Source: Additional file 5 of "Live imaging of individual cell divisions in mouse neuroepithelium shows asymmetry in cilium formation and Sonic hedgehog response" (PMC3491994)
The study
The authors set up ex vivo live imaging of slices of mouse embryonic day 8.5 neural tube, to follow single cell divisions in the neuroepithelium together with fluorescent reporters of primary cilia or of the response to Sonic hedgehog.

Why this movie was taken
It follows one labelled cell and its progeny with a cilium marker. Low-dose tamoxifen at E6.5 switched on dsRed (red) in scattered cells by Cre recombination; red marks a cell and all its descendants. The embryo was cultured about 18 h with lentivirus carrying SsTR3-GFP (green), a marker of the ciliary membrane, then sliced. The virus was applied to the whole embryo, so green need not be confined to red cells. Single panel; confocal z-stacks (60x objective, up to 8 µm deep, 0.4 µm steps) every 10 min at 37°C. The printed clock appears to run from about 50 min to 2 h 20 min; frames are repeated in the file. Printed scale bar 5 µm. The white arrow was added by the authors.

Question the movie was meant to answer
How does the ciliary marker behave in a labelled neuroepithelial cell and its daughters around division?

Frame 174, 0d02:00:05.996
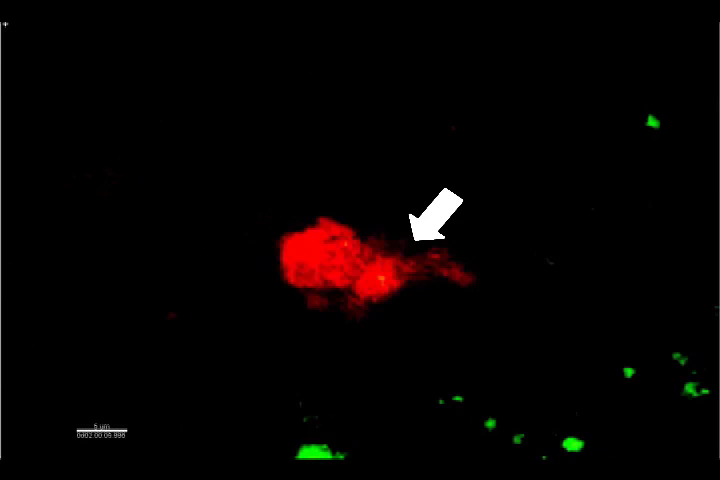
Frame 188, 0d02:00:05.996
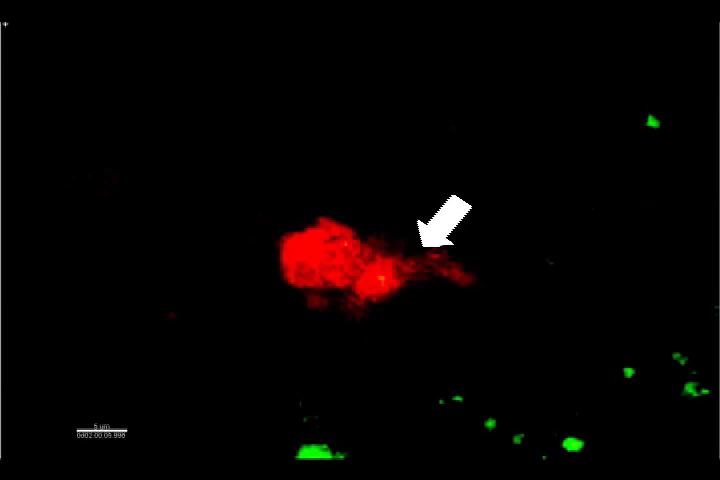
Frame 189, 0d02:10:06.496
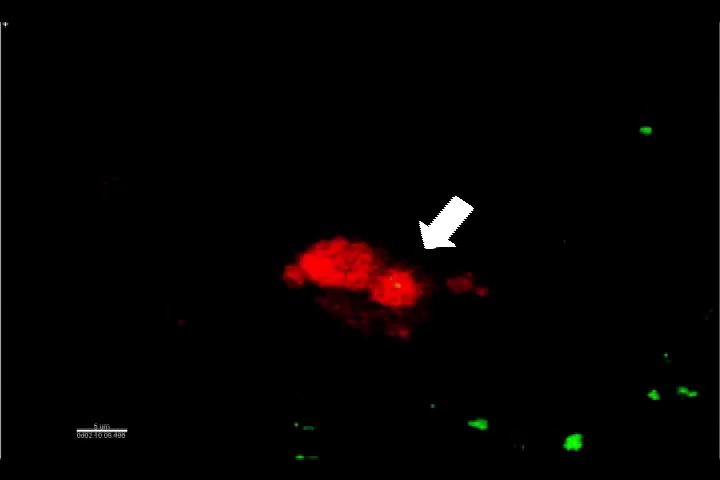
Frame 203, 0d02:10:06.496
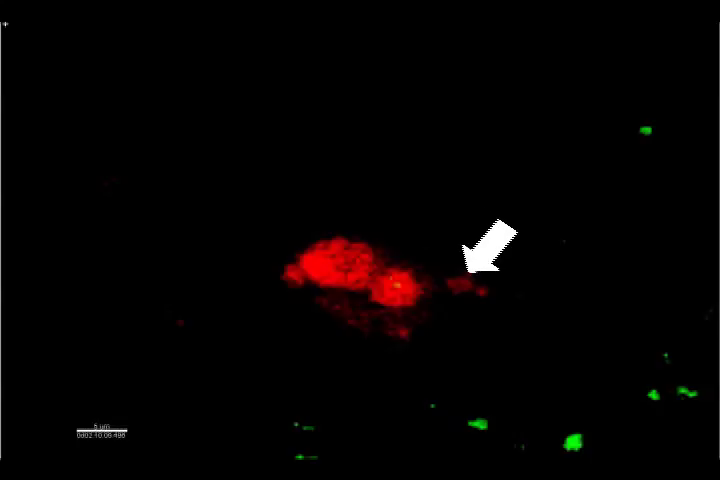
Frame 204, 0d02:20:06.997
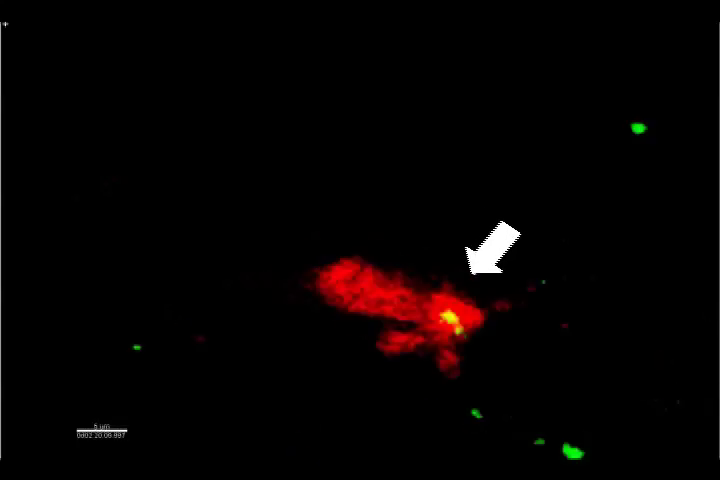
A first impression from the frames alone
A strong SsTR3-GFP focus returns on the smaller lobe only. Frames: both large edge foci present at 1:50 are absent at 2:00 and 2:10. At 2:20 one bright, tailed focus lies over the smaller lobe, while the larger lobe shows none. Established knowledge: neural progenitor daughters can rebuild cilia at different times, the one inheriting the older mother centriole usually first. Inference: this could be unequal timing or inheritance of ciliary membrane between daughters. It is unusual that the smaller, less prominent lobe is the one marked. Total dsRed also recovers at 2:20, so an old cilium coming back into the stack explains it equally well, and division is unproven.

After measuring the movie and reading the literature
Cilium signal returns over only one daughter
In the one labelled mouse neural tube cell filmed, a bright ciliary-marker spot reappears over only the smaller of two lobes after an apparent division, which is the asymmetry the authors made the movie to show, although the movie cannot tell a newly built cilium from an old one moving back into view.

First, what could not be tested: this is one cell in a projected file with no depth, chromatin, membrane or centriole marker. Whether the focus is newly built, and which daughter owns it, cannot be decided.

A neural progenitor loses or shortens its cilium around mitosis and each daughter rebuilds one, often at different times (established; reviewed in PMC8566538). The movie was made to show that in the mouse E8.5 neural tube.

The observation is right, in 1 of 1 cell. The cell rounds, elongates and by 2:00 has a larger and a smaller lobe. Two bright foci at its edge at 1:50 are missing at 2:00 and 2:10. At 2:20 a bright focus about 3.4 µm long lies over the smaller lobe; the larger has no pixel above threshold. One correction: 2:00 and 2:10 are not empty. A faint dot is in the smaller lobe at both times and a fainter one in the larger lobe at 2:00.

Several measurements speak against reading this as a cilium being rebuilt. The frames hold three time points and the bright focus is at one. A bright focus is missing at 3 of 15 time points, in two episodes, and one of these (0:30) is in the undivided cell. Red falls 45% from 1:50 to 2:10 and recovers at 2:20, as if part of the cell left the stack, though at 0:30 red was rising, so depth is not proven either. The returned focus has a similar integrated green to that at 1:30, with display saturation. In the authors' IMCD3 example the first cilium is marked about 7 h after division, not 20 min (a different cell type). An old cilium coming back is at least as likely as a new one.

The paper already reports the asymmetry: legend, text and Fig 6A-E, where the outlined daughter with the focus is the smaller one. The authors count 22 of 24 live divisions with cilia and 156 of 178 fixed pairs. By eye Fig 6A-E is this cell mirrored; panel E would be one frame past the movie and keeps one focus (inference). Panels B and C apparently match 1:40 and 1:50 but lack the two bright edge foci in the movie, and the text does not explain it.

In the four other movies opened I could score the event independently in none. A membrane patch carried through mitosis is the remaining novel reading, at about 10%. The finding is real, is the authors' own result, and its mechanism is unresolved here.

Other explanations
1) An existing cilium or ciliary membrane patch left the stack (up to 8 µm deep) at 2:00-2:10 and came back. FOR: red falls 45% from 1:50 to 2:10, then rises 46%; the focus also vanishes and returns at 0:30-0:40; integrated green at 2:20 (47.9k) is near that of the single focus at 1:30 (49.0k), though both are display-saturated; brightest-point position relative to the cell is similar (+36,+18 px at 0:40; +54,+26 at 1:50; +49,+8 at 2:20). AGAINST: at 0:30 red was rising, so red does not track focus loss; faint dots in the smaller lobe at 2:00-2:10 suggest a weaker signal still in range. About 40%.
2) An inherited ciliary-membrane remnant. FOR: faint dot in the smaller lobe at 2 of 2 dim time points. AGAINST: few tens of pixels, a dot in the larger lobe too at 2:00, no centriole marker, and the edge foci may not belong to this cell. About 10%.
3) A neighbour's cilium projected over the lobe; virus was given to the whole embryo. FOR: the 1:40-1:50 foci sit at or beyond the red edge; many unowned foci in the field. AGAINST: at 2:20, and apparently in Fig 6E, the focus is inside the lobe's outline, but projection alone cannot prove ownership. About 15%.
4) No division: lobulation or fragmentation of a stressed cell, with red fragments at 2:00-2:20. AGAINST: rounding then two bodies, as in S2. About 15%.
These overlap and do not sum to one.

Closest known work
Nearest, opened: PMC3491994 (the source): same movie, same claim, with counts. Nothing about the main observation is left as new; only the faint dots at 2:00-2:10, the 0:30 gap and the movie-figure difference are unreported there.
PMC8566538 (review, opened): describes Paridaen et al. 2013 (ciliary membrane remnant with the older mother centriole, earlier cilium re-formation) and Anderson and Stearns 2009 (asynchrony in cultured sisters). Same: one daughter first. Differs: centriole age and remnant inheritance are not marked in this movie. The primary papers were not read.
PMC3312602 (Anderson and Stearns 2009): attempted, not in the open collection.
PMC7252506 (chick neural tube, Arl13b particle in differentiating neurons): only the abstract opening was seen; a word search inside found no match. Cilium remodelling at apical abscission, not at division.

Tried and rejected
Counting repeated frames as evidence: rejected, three distinct time points.
Reading 2:00-2:10 as complete absence: rejected, faint dots are present.
Total red as proof that depth explains the loss: not decisive, since the 0:30 loss came while red rose.
A first low-threshold test at 0:30 was contaminated by the scale bar; redone on the cell mask, where it found the foci at 0:20 and 0:40.
S3 as a blinking baseline: drift and fades built into the file prevent a clean persistence rate.
Quantitative overlay of Fig 6 on the movie: impossible, figure files are not in the sandbox; the match is by eye.
The smaller lobe being marked as meaningful: rejected, lobe sizes are projected areas of a possibly clipped cell.

